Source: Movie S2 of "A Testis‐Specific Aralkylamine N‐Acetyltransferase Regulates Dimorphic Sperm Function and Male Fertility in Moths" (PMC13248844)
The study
The authors work on the fall armyworm, Spodoptera frugiperda. Like most moths, its males make two kinds of sperm: eupyrene (with a nucleus, able to fertilize) and apyrene (without a nucleus, not fertilizing). They use CRISPR/Cas9 to knock out LTNAT, a gene expressed only in the testis, and examine both kinds of sperm.

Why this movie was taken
It shows apyrene sperm from an LTNAT-/- (homozygous knockout) male after mating; Movie S1 is the matching wild-type control. The supplement describes the sperm as in the bursa copulatrix of the mated female; the main text says they were isolated from the spermatophore, the sperm packet passed to her. Single greyscale panel; no fluorescent marker or stain is mentioned, and the type of light microscopy is not stated. The red clock is in seconds and runs from 0 to about 10.6 s over 50 frames, roughly 0.2 s apart. No scale bar is visible, and the time since mating is not given for this movie.

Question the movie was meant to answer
What movement, if any, do apyrene sperm from LTNAT-/- males show after transfer to the female?

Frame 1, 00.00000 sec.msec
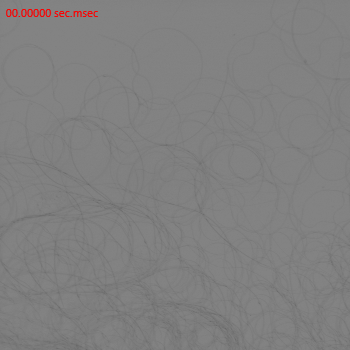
Apyrene sperm are essentially long, thin flagella without a nucleus: a microtubule axoneme whose dynein motors bend the tail, with mitochondrial derivatives alongside. In moths generally, males pass them to the female in a spermatophore together with the fertilizing eupyrene sperm. In other species such as the silkworm, secretions from the male tract activate apyrene sperm around the time of transfer. Their vigorous beating is thought to stir the contents and help eupyrene sperm separate and move on toward the spermatheca, and silkworm mutants lacking functional apyrene sperm fail to deliver eupyrene sperm there. This experiment asks whether apyrene sperm still move when the male lacks the testis-specific gene LTNAT.

The mutant male has evidently formed and transferred long apyrene filaments, since many unstained threads lie here, crossing in a dense mat on one side and thinning to separate cells on the other. Many of the sparser sperm curve into smooth, nearly closed loops, while others run alongside one another in loose strands, so at least some are free of tight bundles. Loops could belong to actively bending flagella or to slack filaments coiled passively at rest. One still image cannot separate these, so motility remains open until the same loops are followed over the next seconds.

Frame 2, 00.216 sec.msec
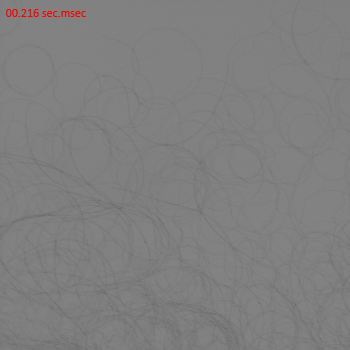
The mutant apyrene sperm barely move over this first fifth of a second. Nearly all loops, neighbours and crossings stay put: under 2% of the filament positions change clearly, against about a third over the same interval in the wild-type movie, where many sperm take new curves from one sample to the next. Large, fast waves are therefore not evident here, and coarse sampling alone cannot explain their absence.

The cells are not wholly at rest. Along an oblique strand at the thinning edge of the mat, two filaments that meet at a junction and again at a crossing bow apart by about a quarter of their spacing, and a few thin threads nearby shift. Small dark marks along several other filaments keep their positions, which argues against fast sliding in those. Most sperm thus look quiescent while a few bend slightly, but one interval cannot say whether dynein-driven bending is defective, activation failed, or the cells are held by the surrounding mat.

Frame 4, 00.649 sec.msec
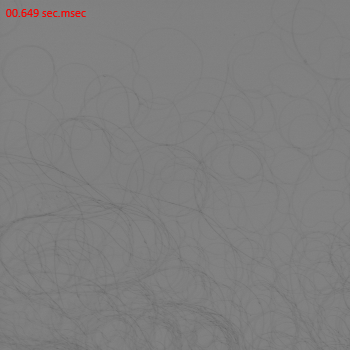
Some of the mutant apyrene sperm do appear to be moving: over these 0.4 s, several of the thinnest filaments change their curvature while most dark strands beside them stay put. At the upper edge of the mat, fine loops near the crossing strands reshape, and just outside it a pale filament takes on a more distinct wavy kink. The isolated round loop at the sparse edge shifts its outline slightly. The filament pair on the oblique strand bows a little wider and comes partly back, while its two ends stay joined.

Drift or fluid flow should carry neighbours together, so such local, mismatched changes point to bending within individual flagella, probably from axonemal dynein, though a moving neighbour could also tug on a slack thread. No sperm visibly travels across the field. Sampling every 0.2 s could also miss complete fast beats, so beat frequency cannot be measured here.

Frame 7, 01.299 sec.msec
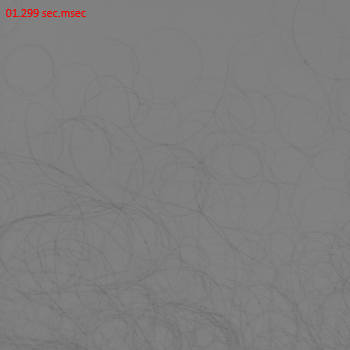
The fine apyrene sperm keep reshaping while most thick strands around them hold still, so the mutant cells probably retain some active bending, though no net travel. The wavy kink in the pale filament beside the mat smooths into a rounder arc, and the turns of the isolated round loop come slightly apart in places, as if two turns of one flagellum, or two overlapping sperm, have slipped. On the oblique strand, the filament pair that had bowed apart draws closer again between ends that stay joined.

Meanwhile the junctions and the dark marks along the strands stay in place, which argues against bulk flow or stage drift. Bends that form and relax at separate sites are what intermittent or low-amplitude dynein-driven bending would produce, although elastic recoil, or pulling by a moving neighbour, could still explain some of them. Many sperm in the open sparse zone do not move at all, even where few others touch them, so contacts alone cannot account for the stillness.

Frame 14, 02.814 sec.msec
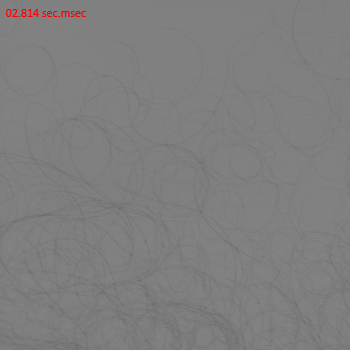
The mutant apyrene sperm continue to bend locally without going anywhere. Over these 1.5 s, fine filaments along one side of the large looped bundle in the mat shift and spread. On the oblique strand, the filament pair parts again, by about half its spacing, into an open lens between its joined ends. In the round doubled loop at the sparse edge, the turns begin to separate on the side away from the mat, while they stay pressed together on the side facing it.

The main strand junctions and a dark mark on a filament inside the bundle barely move, so the whole mat is not flowing or contracting. The simplest reading is still weak or intermittent axonemal bending in some sperm, with contacts passing small pulls to neighbours. A pair that opens, narrows and opens again is harder to explain by passive slipping, though a changing pull from elsewhere could do it. I see no repeated wave travelling along a flagellum and no sperm leaving its loop, though sampling at about 0.2 s could hide fast strokes.

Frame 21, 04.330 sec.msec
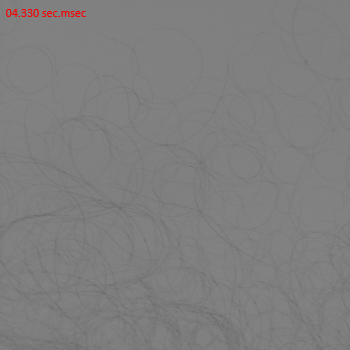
The mutant apyrene sperm keep shifting at scattered sites, and a coil at the sparse edge now makes the clearest movement so far. In the round doubled loop, one turn swings well out on the side away from the mat, while the turns also part on the side facing it. The point where they cross moves steadily one way along the top of the coil, covering roughly an eighth of its circumference in about 1.3 s. A crossing that travels round while the coil stays in place could mean that a slow bend is moving along a flagellum, or that one turn is creeping past the other. It is far slower than a normal flagellar wave.

Below the large bundle, fine strands fan apart and small loops lose their outlines, and small loops in the dense edge rearrange, while the main junctions and the mark inside the bundle hold. Low-level axonemal activity in some cells remains probable, with contacts holding others, but slack passed on by a neighbour's tug is not excluded. There is still no net progress, at a sampling rate too coarse to measure beating.

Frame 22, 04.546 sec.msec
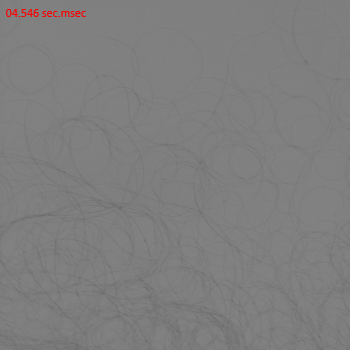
Some apyrene sperm of the mutant can change shape within a single sampling step. In about 0.2 s the outer of two nested loops in the sparse zone pushes upward until it lies against the strand above, while the inner loop hardly moves. Small loops in the dense edge rearrange as well, and the bulge in the doubled loop shifts a little farther round. Elsewhere the mat is almost unchanged: on the oblique strand, the filament pair stays open as before.

A change this quick, confined to one loop beside a still one, fits a brief burst of axonemal bending in a flagellum pinned at its contacts better than slow uncoiling, although a released contact could also let a bent filament spring aside. Most loops and thick strands stay in place, so any activity still produces no visible travel, and one step cannot reveal wave direction or beat rate.

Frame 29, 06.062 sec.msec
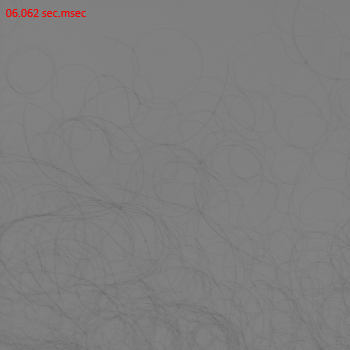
The mutant apyrene sperm keep changing shape in place, and the bulge in the round doubled loop now collapses. By about 5.4 s the turn that had swung out on the side away from the mat lies against its partner again, and soon after, the gap on the mat-facing side narrows too. A coil that opens and largely recloses within three or four seconds is not simply uncoiling, which favours weak axonemal bending or creeping, although elastic recoil could account for the closing half. Thermal jostling is an unlikely cause, because axonemes are generally too stiff to be flexed this much by it.

The outer nested loop that had jumped upward stays where it went, so that change was not a passing beat. Beside the thinning edge of the mat, a large smooth loop keeps the wavy lower side and kink it has had all along, and the filament pair on the oblique strand stays parted, while fine threads nearby rearrange. The strand's junction and the mark inside the large bundle hold. After six seconds there is local bending without a sustained travelling wave or progress.

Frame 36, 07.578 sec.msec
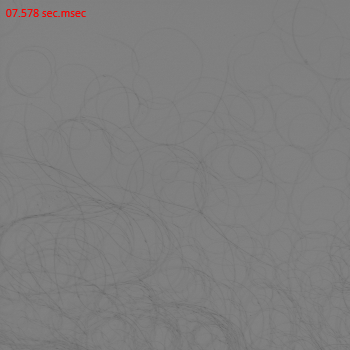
The mutant apyrene sperm are still bending in place after 7.5 s, with no sign of running down or of starting to swim. The sharpest change is on the oblique strand. Between about 6.9 and 7.4 s, the filament pair that had stood apart for several seconds draws together to about half its spacing, mostly within one 0.2 s step, and the crossing at its far end slides toward the junction. The pair seems to zip up where its filaments touch. A sudden straightening or pull by one flagellum could do this, as could adhesion closing a slackened pair.

In the round doubled loop at the sparse edge, the gap on the side facing the mat reopens wider than before, while the far side stays closed. The spare length may have moved from one side of the coil to the other as a turn crept round, or the turns may be bending separately. Small loops rearrange on both sides of the strand, but the junction and the large bundle hold. I still cannot follow a repeated wave along any single sperm.

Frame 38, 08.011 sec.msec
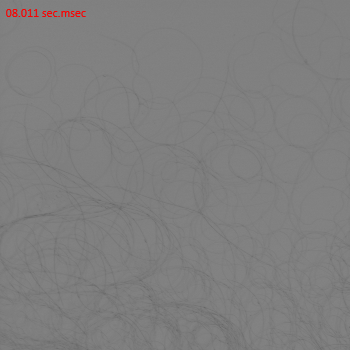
The mutant apyrene sperm make only small changes here, and some of the new shapes last beyond one sample. Beside the junction on the oblique strand, a small loop opens into broader, fainter arcs within about 0.2 s and has not re-formed by the next sample. Farther along, near the dense edge, fine filaments gather into rounder, nearly nested loops. The filament pair on the strand itself stays close together, as it has since it zipped up, and the junction holds.

Loops opening at one site as others round up nearby suggest separate flagella bending, not the whole mat relaxing together, though filaments sharing contacts could pass tension between these sites. The round doubled loop at the sparse edge keeps its gap on the side facing the mat and shifts only slightly, too little to tell creeping from bending. Larger loops keep their places, so the activity still yields no visible swimming or traceable wave.

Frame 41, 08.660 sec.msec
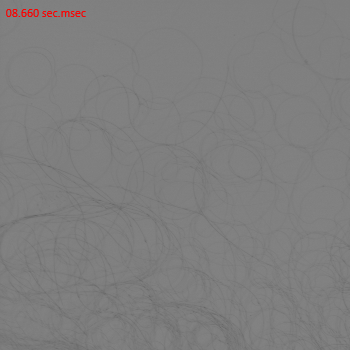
The mutant apyrene sperm keep bending locally around fixed contacts, while some bends are simply held. The large smooth loop beside the thinning mat edge keeps its wavy lower side and kink almost unchanged through this 0.65 s, as it has since the start. A propagating flagellar wave should carry such a bend along the cell, and in the wild-type movie deep bends do travel along strands over a few samples. Here the curvature is probably locked by inactivity, by contacts, or by dyneins working without coordination along the axoneme.

Close by, fine filaments below the oblique strand's junction change arc between successive samples and end in a rounded loop just beneath it, while the junction barely moves. Near the dense edge, the nested loops shift their spacing without dispersing. Active and quiet stretches thus lie side by side, which fits uneven, weak axonemal activity, although neighbours' tugs could move the fine threads. The round doubled loop changes only in its overlap, and no sperm advances.

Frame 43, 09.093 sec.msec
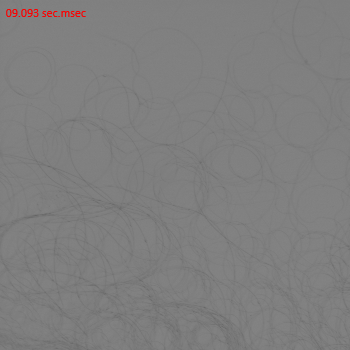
The large smooth loop beside the thinning mat edge starts to widen, so a mutant apyrene sperm that had held its shape for more than eight seconds can still change it. Its upper and outer sides move outward, while its wavy lower side and kink stay as they were. Bending in one part of a flagellum, or extra length fed in from beyond the loop, would both widen it. On the oblique strand, the filament pair draws slightly closer between its joined ends.

The rounded loop beneath the junction does not last: it opens into a longer, fainter arc. Beside the upright filaments above the junction, by contrast, a small loop becomes more distinct. The round doubled loop at the sparse edge shifts its turns only slightly. Gains and losses of curvature at separate sites again fit weak, uncoordinated activity, although neighbours' pulls could contribute, with no bend I can follow along a flagellum and no sperm leaving its place.

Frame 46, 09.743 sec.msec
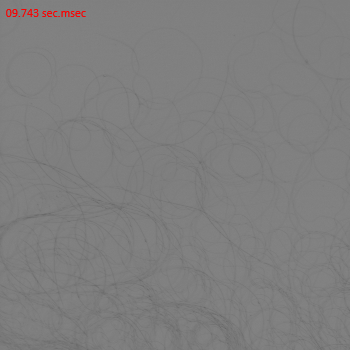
The mutant apyrene sperm keep bending in place, and this can change one part of a loop while another holds. The large smooth loop beside the thinning mat edge goes on growing and rounding along its upper side, yet its lower side stays wavy, so its curvature is not locked all round. More than one sperm may contribute to the outline. In the sparse zone, the outer nested loop drops back toward the crossing below it, undoing its earlier jump, while that crossing holds. A movement this local cannot be stage drift or bulk flow.

On the oblique strand, the filament pair parts again to almost twice its spacing, and beside it a fine filament arches out toward the sparse zone within the last step. The upright filaments above the junction gather into a tighter bundle. A rounded loop is again recognisable beneath the junction, which itself moves little. Openings that reverse at the same site favour weak axonemal bending of anchored flagella, with neighbours' pulls possible. I still see no net travel or wave I can follow.

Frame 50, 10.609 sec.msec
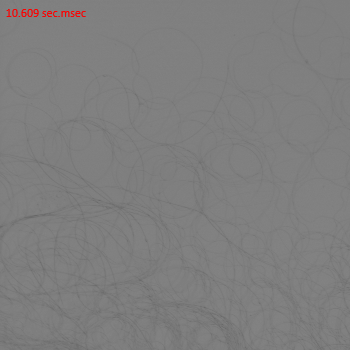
The mutant apyrene sperm are still bending in place as the record ends. Beside the far crossing of the oblique strand, a fine filament tightens into a clear small ring over the last two samples, while the arch that had just risen next to it sinks and kinks. The filament pair on the strand draws together again. The upright filaments linking the two junctions nearby spread and become wavier, while the junctions stay joined, and the large smooth loop keeps its wavy lower side.

A pair that has parted and closed several times at one site is hard to explain by a slack filament simply relaxing, so weak, uncoordinated axonemal bending in anchored flagella remains most likely, though neighbours' pulls may contribute. Across 10.6 s these LTNAT-/- sperm show local movement but no visible swimming or traceable wave, and about three quarters of the filament positions seen at the start are still occupied. In the wild-type movie only about a third are, little above what chance overlap would give. Sperm here are thus clearly less active than in the wild-type field, although some axonemal function probably survives. One field of each, with unknown time since mating, cannot prove that the gene causes this, and any effect on eupyrene sperm is not tested here.

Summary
Apyrene sperm are anucleate flagella whose axonemal dyneins bend the tail. In moths generally, they travel with eupyrene sperm in the spermatophore, become motile there, and are thought to help eupyrene sperm move on (PMC10926456); silkworm mutants with immotile apyrene sperm support this role (PMC7477584). Here LTNAT-/- males have formed and transferred long filaments, which lie in a dense mat that thins to separate loops. Most keep their places for 10.6 s, and many sparse loops do not move at all. A minority bend slowly. On an oblique strand, a filament pair parted and closed repeatedly between its joined ends, with its sharpest closure at about 6.9–7.4 s and another opening and closing after 9.1 s. In a doubled round loop, one turn swung out on the side away from the mat between about 2 and 4.5 s and fell back by 5.4 s; a gap on the mat-facing side opened from about 3 s, narrowed by 6 s and was wide from 7.6 s to the end. An outer nested loop jumped at 4.5 s and returned by 9.7 s, and a large loop that had held its shape widened from about 9 s. The likeliest cause is weak, uncoordinated axonemal bending, although tugs between neighbours, elastic recoil and released contacts could explain part of it.

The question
The mutant apyrene sperm show small local movements: fine filaments change arc and loops shift in place, but no sperm visibly travels and I could follow no repeated wave along a flagellum. In the wild-type movie, sampled at the same 0.2 s, deep bends travel along strands and many sperm take new shapes from sample to sample. Neighbouring frames correlate at about 0.66 there and 0.95 here, and about a third of wild-type filament positions change in the first step against under 2% here. Movement is therefore strongly reduced in this field, but not abolished. The limits are that active bending is inferred, 0.2 s sampling hides beat frequency, and each genotype is shown by one field, with different crowding. Time since mating also matters: in the related moth Spodoptera litura, apyrene motility falls with time after mating (PMC10926456). Replicate fields at a matched time are needed before the loss is blamed on LTNAT.

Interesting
First, many sparse sperm lie in smooth, nearly closed loops and stay still for the whole record, even where few others touch them. Adhesion to neighbours cannot easily explain that, so failed activation, exhausted energy supply or inactive dynein are better guesses, although sticking to the glass is possible. The supplement's figure title reports that apyrene flagellar ultrastructure is not disrupted, which makes a grossly broken axoneme less likely. Adding trypsin, which activates silkworm apyrene sperm, or reactivating demembranated sperm with ATP would separate an activation fault from a motor fault.

Second, the turns of the doubled round loop separate while their crossing moves one way around the top of the coil, about a fifth of the circumference in 1.7 s. A slow bend may be moving along one flagellum, or one turn may be creeping past another. The movement is certain, the mechanism is not. Sparse fluorescent labelling with imaging at 100 frames per second or more would follow single cells.

Third, the filament pair on the oblique strand opens and closes while its ends stay joined, and the far crossing slides as it zips up. Sperm may adhere side by side through surface or seminal material, so weak bending by one parts or closes the pair. The repeated movement is clear, the adhesion is a guess. Gentle dilution, with and without a dynein inhibitor, would test whether contacts or motors set this motion.

